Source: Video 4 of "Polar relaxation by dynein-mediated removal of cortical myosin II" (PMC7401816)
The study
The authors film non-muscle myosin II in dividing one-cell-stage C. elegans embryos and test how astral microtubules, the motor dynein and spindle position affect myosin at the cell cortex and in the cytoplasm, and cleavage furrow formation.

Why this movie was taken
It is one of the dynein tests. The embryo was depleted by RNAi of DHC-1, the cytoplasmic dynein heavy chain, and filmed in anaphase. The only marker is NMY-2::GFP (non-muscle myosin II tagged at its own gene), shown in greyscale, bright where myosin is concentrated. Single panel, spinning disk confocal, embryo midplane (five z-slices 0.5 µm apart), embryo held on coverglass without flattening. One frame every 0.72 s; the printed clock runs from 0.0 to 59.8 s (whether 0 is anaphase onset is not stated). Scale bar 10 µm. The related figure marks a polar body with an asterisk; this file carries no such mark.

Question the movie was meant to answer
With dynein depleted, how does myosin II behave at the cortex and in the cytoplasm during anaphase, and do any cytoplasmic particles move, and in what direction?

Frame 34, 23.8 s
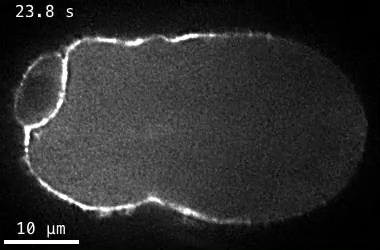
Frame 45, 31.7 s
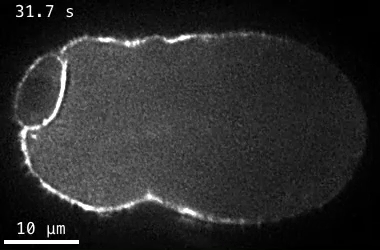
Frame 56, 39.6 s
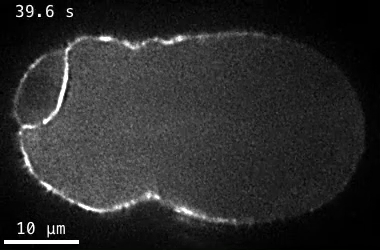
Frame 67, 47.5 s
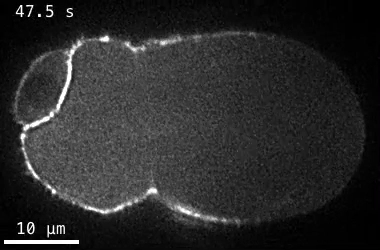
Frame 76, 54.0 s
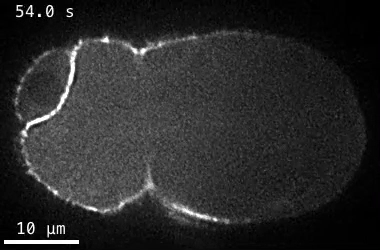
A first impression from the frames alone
The myosin patch stays behind the furrow although cortex flows toward the furrow. Seen: from about 22 s to the end, the brightest in-plane myosin on the deeper flank stays roughly 4-6 µm behind the fold tip, although foci farther back move anteriorly at several to about 11 µm/min. Late on, the bright centre does not advance, and the cortex between patch and tip becomes relatively dim. Flow at that speed should have carried the same material into the fold. Inference: the patch may be a standing zone, with myosin added posteriorly and lost or moved out of plane anteriorly. Peak myosin would then sit on the furrow's shoulder instead of its tip.

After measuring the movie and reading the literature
Myosin piles up behind furrow as flow slows
In one dividing worm embryo a bright band of the motor protein myosin seems to stay parked behind a cleavage fold, but tracking shows that the cell surface there keeps creeping toward the fold, crowding together and gaining myosin behind, while the fold itself deepens.

This rests on one dhc-1 embryo and one fully measured fold. Two needed tests could not be run: z-stacks for tilt and bleaching for turnover.

Between about 20 and 49 s a bright myosin band lies 5-6 um behind the deeper fold, with a dim stretch between. The gap survives integration across the cortex (63-73 against ~198). The fold tip is about as bright as the band until 49 s.

The inference needs correcting. Foci moving at 11-13 um/min lie several micrometres farther back, while the patch moves at 2.4-6.4 um/min, so nothing required it to have entered the fold. It does advance: horizontal distance to the fold mouth falls from 4.7 to 3.1 um. Distance along the surface barely changes, because the flank steepens, and the true tip runs inward as a faint streak. Late on, the bright centre steps back to 8 um because cortex from behind has arrived and brightened.

From frame 40 to 82, cortex between two tracked ridges shortens from 8.2 to 5.4 um with roughly constant myosin (narrow 4749 to 4742, wide 6116 to 6838). Crowding therefore explains much of the brightening, but not all. The same segment gained 23-31% before frame 40 with 7% shortening, and two segments farther back gained 1.8-2.0-fold with only 1.2- to 1.6-fold shortening. The front segment lost 20-37%, and lengthened slightly at the end. So the reader's "gain behind" has support; "loss in front" is weak, since it depends on one poorly resolved ridge, clipped pixels and a projection in which a second outline shows tilt.

Of five folds that could be judged, two show the band clearly: this one and, on the anterior shoulder, the upper lin-5 fold. The control V3 lower fold is weak; the lower lin-5 fold and the opposite fold of this embryo do not show it. It is not general, not confined to the posterior side, and no link to dynein loss is shown.

The paper uses this embryo only for missing particle motion; Fig 2B shows the late flank signal without comment, and a referee noted converging tracks. Published compression reaches 0.72 per min and myosin exchanges with a 4.9 s half-time; my 0.5-1.0 per min is similar. A bright pattern that outlives its molecules is expected. I read this as an ordinary case of converging flow with myosin uptake. What remains open is whether myosin is truly lost just behind the tip.

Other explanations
1. Standing zone: net gain behind, net loss in front. Gain behind as a contributor, about 55%: for, B-C, M-B and early P-B; against, circumferential crowding or focus could mimic it. Loss in front, about 35%: for, P-M falls 20-37%; against, it rests on ridge M, poorly resolved after frame ~70, and on clipped pixels. A zone standing still in the lab frame is against the data: P advances.
2. Tilt or rotation of the fold, contributor, about 50%. For: a second dim outline outside the patch appears after ~25 s and grows, and five slices span 2 um. Against: the gap stays dim after integration across the cortex. Needs z-stacks.
3. Two separate contractile bands, about 10%. For: chromatin in Fig 2B lies around and behind the fold. Against: the inward septum forms at the existing fold, not at the patch.
4. Bleaching, splice or saturation as sole cause: rejected; clipping does limit the numbers.

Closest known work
Nearest: PMC7546906 (opened): C. elegans zygote, flow to 4.5 um/min, equatorial compression up to 0.012/s (0.72/min), polar-cortex myosin half-time 4.9 s, k_off 0.07/s, faster than compression. Same: converging flow with fast exchange; my 0.5-1.0/min is similar. Different: control and motor-dead embryos, surface view, no patch behind a fold. Left as new: only the description of a shoulder band with a dim gap, in 1 dhc-1 fold and 1 lin-5 fold.
PMC6063732 (opened): compression in the Rho zone continues during constriction; cortex between ring and poles flows without compression. Different: here convergence reaches several um behind the fold.
PMC5117871 (opened): flow compression aligns actin; pseudocleavage furrow sits at a boundary without local myosin increase.
PMC9799973 (opened): dhc-1(RNAi) leaves the spindle posterior and enhances ECT-2 asymmetry; no patch in passages read.
PMC7401816 (source, opened). PMC6803361 and PMC12013513 seen in search only.

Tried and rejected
Windowed correlation velocity in fold coordinates: correct on synthetic converging flow (-4.66 against -4.80 at 6 um) but gave +15 to +19 um/min in the saturated patch; not used there. Automatic ridge A jumped between features in frames 46-50; replaced by hand-anchored ridges. Tip finding failed in V2 and upper folds of V3 and V4; not used; V4 and V5 upper redone as plain x-kymographs. One script crashed. Corrected from my first draft: tip and patch are equally bright only to ~49 s, not 55 s; the early P-B gain, the B-C gain, the late P-M lengthening and the V5 lower fold had been left out.

